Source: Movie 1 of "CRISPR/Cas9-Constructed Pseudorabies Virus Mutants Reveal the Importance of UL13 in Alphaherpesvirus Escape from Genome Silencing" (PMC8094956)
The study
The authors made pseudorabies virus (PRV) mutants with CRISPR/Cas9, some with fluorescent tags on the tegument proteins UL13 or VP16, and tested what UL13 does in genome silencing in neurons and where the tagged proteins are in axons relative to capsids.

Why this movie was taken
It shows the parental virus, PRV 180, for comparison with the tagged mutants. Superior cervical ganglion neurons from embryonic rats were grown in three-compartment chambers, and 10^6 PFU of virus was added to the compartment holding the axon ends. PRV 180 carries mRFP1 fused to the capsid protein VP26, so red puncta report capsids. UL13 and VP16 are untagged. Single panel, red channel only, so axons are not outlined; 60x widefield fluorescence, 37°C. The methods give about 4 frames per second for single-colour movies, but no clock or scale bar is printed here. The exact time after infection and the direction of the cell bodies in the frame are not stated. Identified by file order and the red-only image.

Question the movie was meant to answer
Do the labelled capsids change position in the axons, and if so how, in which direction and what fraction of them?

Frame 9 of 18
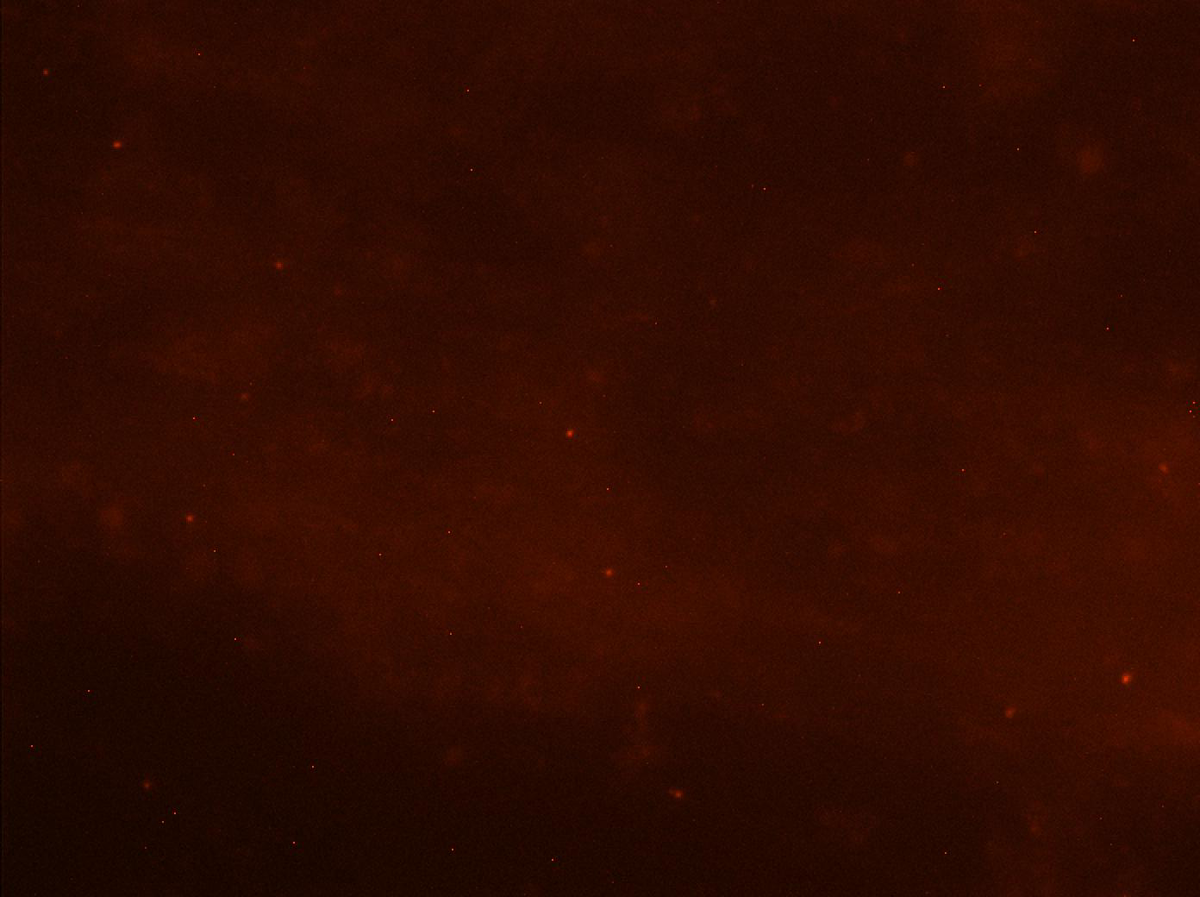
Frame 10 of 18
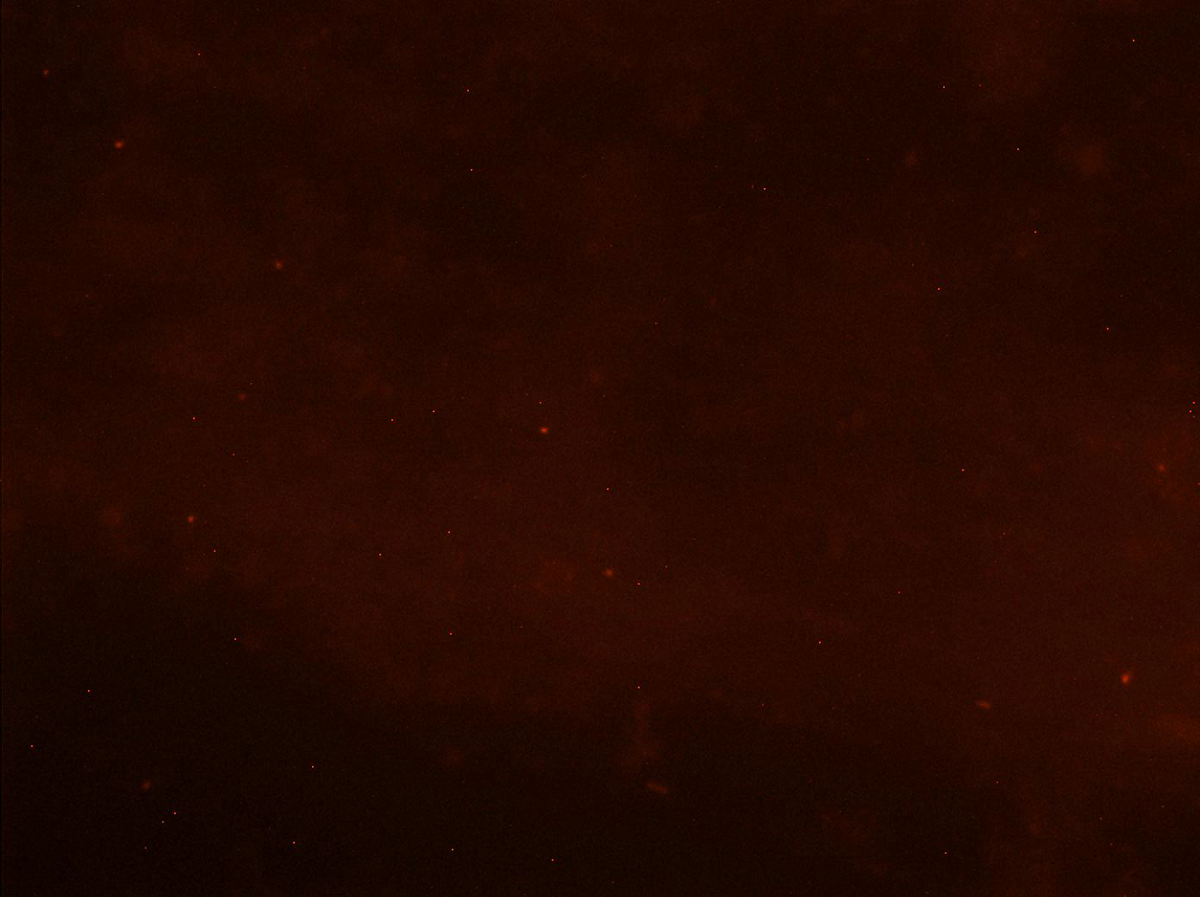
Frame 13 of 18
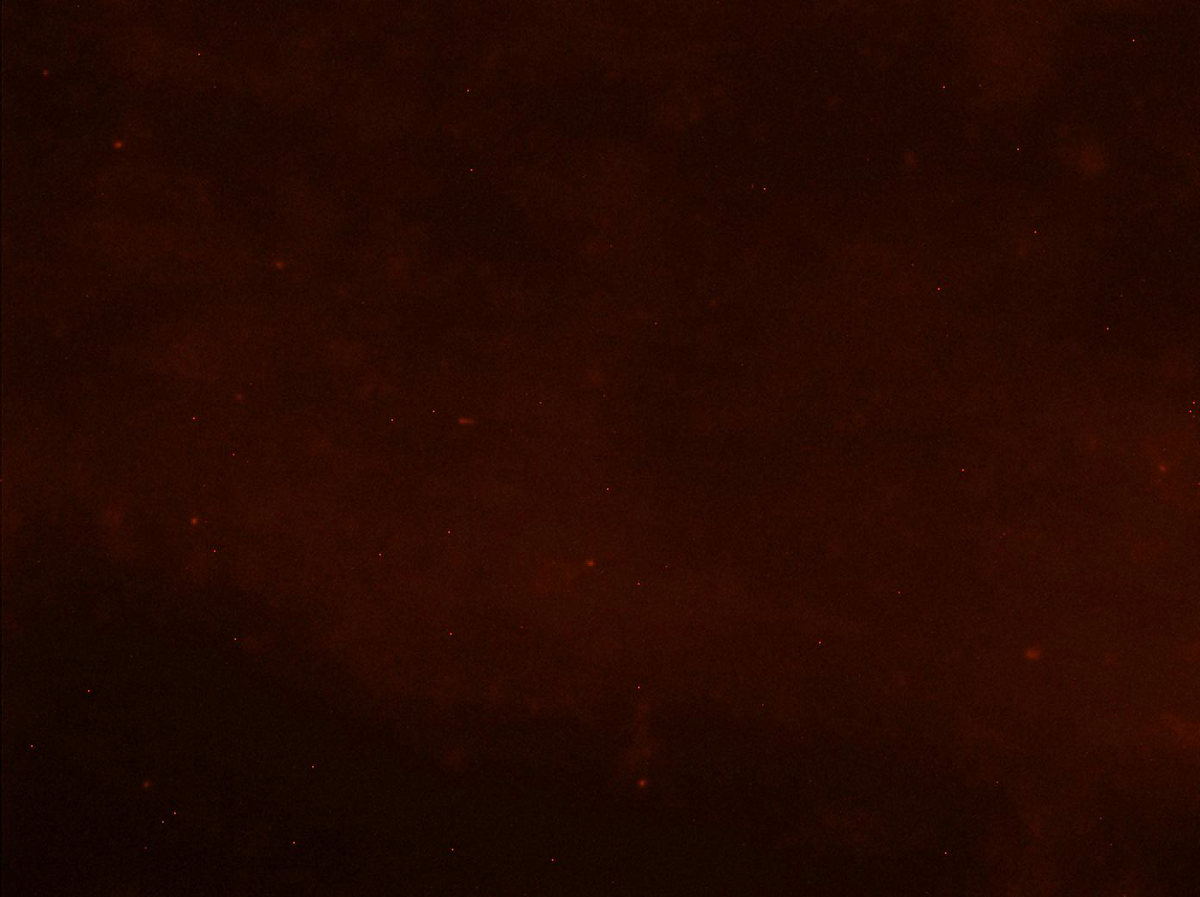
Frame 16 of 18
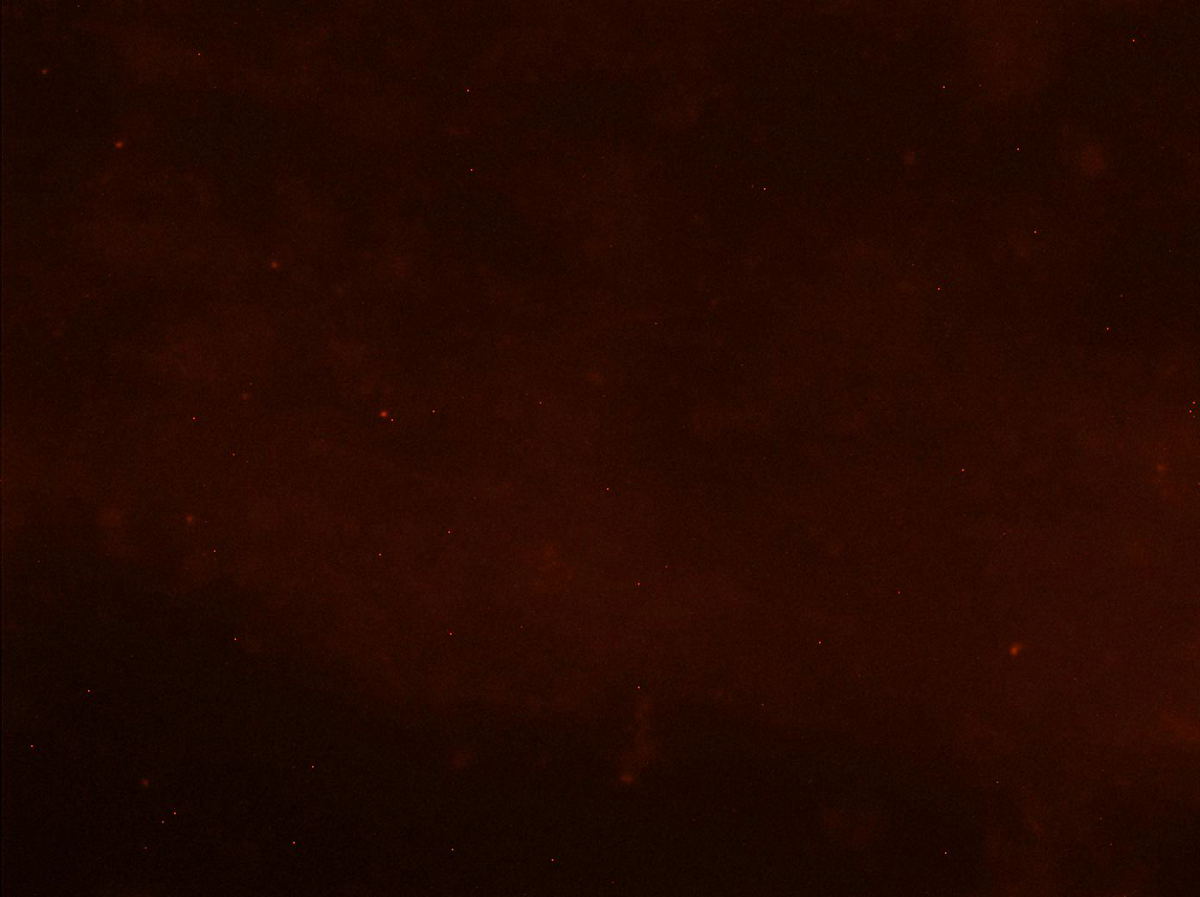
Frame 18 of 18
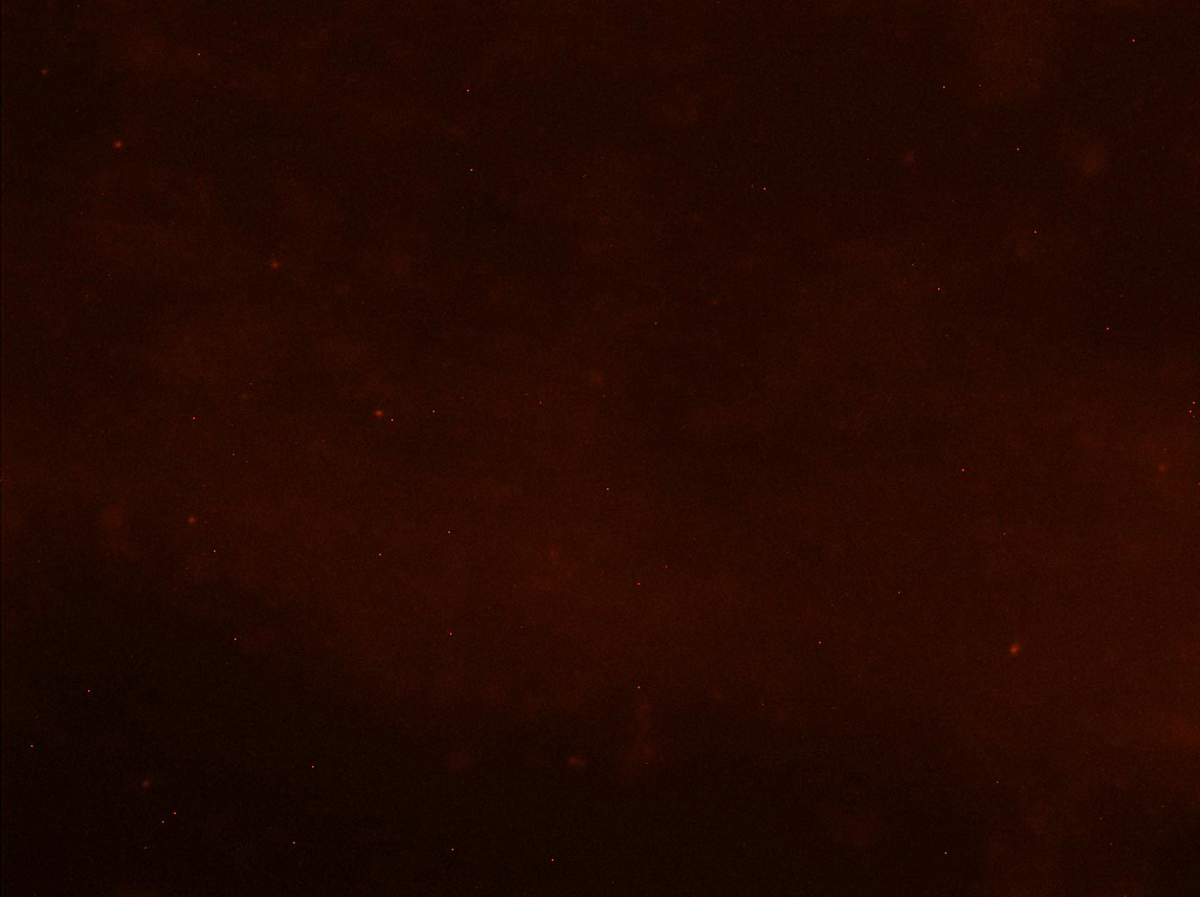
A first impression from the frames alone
A capsid stalls, slips back, recovers and then escapes beside a fixed transverse structure. Seen: a dim elongated structure stays in place in every frame and lies roughly across the direction of capsid travel. The lower-axon capsid advances to the end of this structure by frame 11 and holds through frame 12. It slips back by nearly two spot widths in frames 13-14, recovers in frames 15-16, and then makes one of its longest steps (frames 16-17) once beyond it. Slip, recovery and release all happen beside this one landmark. Established: organelles, varicosities and axon crossings can hold up axonal cargo. Inference: the structure may be a crossing neurite, a glial process or a swelling that narrows or disturbs the microtubule track. A capsid pulled by motors would then stall, recoil and break through, giving a local cause for a reversal the earlier notes left open. Only one capsid is involved, and the haze could be unrelated and out of focus.

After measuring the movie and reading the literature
One virus particle slips back, then moves on
One herpesvirus particle travelling along a nerve fibre really did pause, slip back by under a micrometre and then go on, but nothing shows that the faint structure beside it was the cause.

Whether the hazy structure caused the slip cannot be tested in this movie: only one capsid passes it, once. No later capsid uses that track.

Incoming pseudorabies capsids are carried along axons towards the cell body mainly by dynein. The movement the first reader described is real. The lower capsid stops in frames 11-12, moves back 10.7 pixels by frame 14 (about 1.6 spot widths, roughly 0.8 um by the figure's scale bar), returns in frames 15-16 and then covers 51 pixels along the track in one frame, its longest step. Fit error is a fraction of a pixel and static features do not shift with it. A brightness step between frames 9 and 10 dims every spot checked, including a fixed one, and precedes the slip.

The band is real and static, but its bright knob lies about 30 pixels, some 2 um, from the track and only a faint fringe reaches the path, which stays straight. The phase image in Fig. 5A appears to show the same field, with a bright bleb close to the knob. By hand registration, the band may be a bleb or short process at the bundle edge, not a neurite crossing the axon.

The counts do not support a causal role for haze in general. Two of eight tracked capsids go back more than 5 pixels, and the larger reversal, 13.5 pixels, has little haze beside it. With capsids masked out, 18 pauses on eight tracks are no more common near haze than chance (p 0.71). Against my reading, haze this strong lies near only 2% of all track length, and both dwells at the band rank high on this capsid's own path, although 35% of that path has comparable haze nearby. An earlier unmasked test leaned towards haze. In movie 2, capsid pairs slow at shared places, which keeps local hold-up sites plausible, but neither other movie shows a clear slip and recovery.

The best reading is ordinary stop-and-go transport with a short reversal, about 75%; an obstacle linked to the structure is about 15%. The source paper reports only the moving fraction and mean velocity. Backward velocities of this same virus are on record in PMC8906396, stall and recoil of similar size in retrograde endosomes in PMC4674899, and attribution of endosome pauses to local axonal structures in PMC9008462. What is left as new is one co-location. Imaging several capsids past an identified structure on one axon, with a membrane marker, would settle it.

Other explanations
1. Local obstacle, crossing or adhesion site linked to the structure (about 15%). For: co-location (1 capsid of 1 that passes, 1 event); the band is unusually strong haze; Fig. 5A phase, which looks like the same field by eye, shows a bright bleb at about movie (658,745), near the knob at (647,751) (hand registration, inference). Against: knob centre about 2 um off track, path not bent, no crossing neurite resolved on the track, no general enrichment of 18 pauses at haze.
2. Elastic tether or recoil after dynein detachment (about 8% as the specific cause; no visible landmark needed). For: size (about 0.8 um) is in the reported jump range, mean 0.54 and up to 1.5 um (PMC4674899). Against: the retreat spans two frames and the frame rate cannot separate recoil from kinesin-driven motion.
3. Drift, focus change, codec artefact or identity swap (about 2%). Against: static features hold still, displacement far above fit error, one isolated spot throughout.

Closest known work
Nearest: PMC8906396 (opened, passages read): same virus (PRV 180), trichamber axons; kymographs and velocity histogram to -4 um/s, 0 um/s counted as stationary. Same: stops and backward instantaneous motion. Differs: no link to local structure in passages read. Left as new: only the co-location with the hazy structure, one untested event.
PMC4674899 (opened): retrograde axonal endosomes stall, jump back (mean 0.54 um, up to 1.5 um), some resume; rare in ordinary labelled endosomes. Differs: cargo, laser-induced tether.
PMC9008462 (opened): states that NGF endosome pauses have been attributed to local structures in the axon; only two BDNF cases with temporary reversal. Differs: cargo.
PMC10645962 (opened): cargo stops, turns and jams at cytoskeletal intersections. Differs: not axonal virus.
PMC6950448 (opened): review; bidirectional motion with frequent stops in PRV pUL36 mutants. PMC5749899 (opened): directional bias between entry and egress.
PMC10662051 (not opened, abstract start): vesicles show runs, pauses and reversals without regulators.

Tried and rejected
Drift and splice checks did not explain the slip. First pause-haze test (mean rank about 0.60) was contaminated by parked capsids; the masked, randomised test found no enrichment (n = 18, p 0.71), though pauses on one track are not independent, the sample is small, and the test cannot exclude an effect of this one structure. An apparent back-step in movie 2 (574, 565, 573 px) was two capsids in succession. Another spot in movie 2 wavers at the left edge (about 17 to 12 px); identity and direction were unclear, so it was not counted. An apparent back-step in movie 3 (599 to 614 px) looks like a linking jump between neighbouring tracks. Dimming at f9-11 rejected as biology because the fixed spot also dims. Absolute speeds not used: at 4 frames/s and the figure scale the fast capsid would average about 10 um/s, so the stated frame rate or scale probably does not apply to this file (inference).

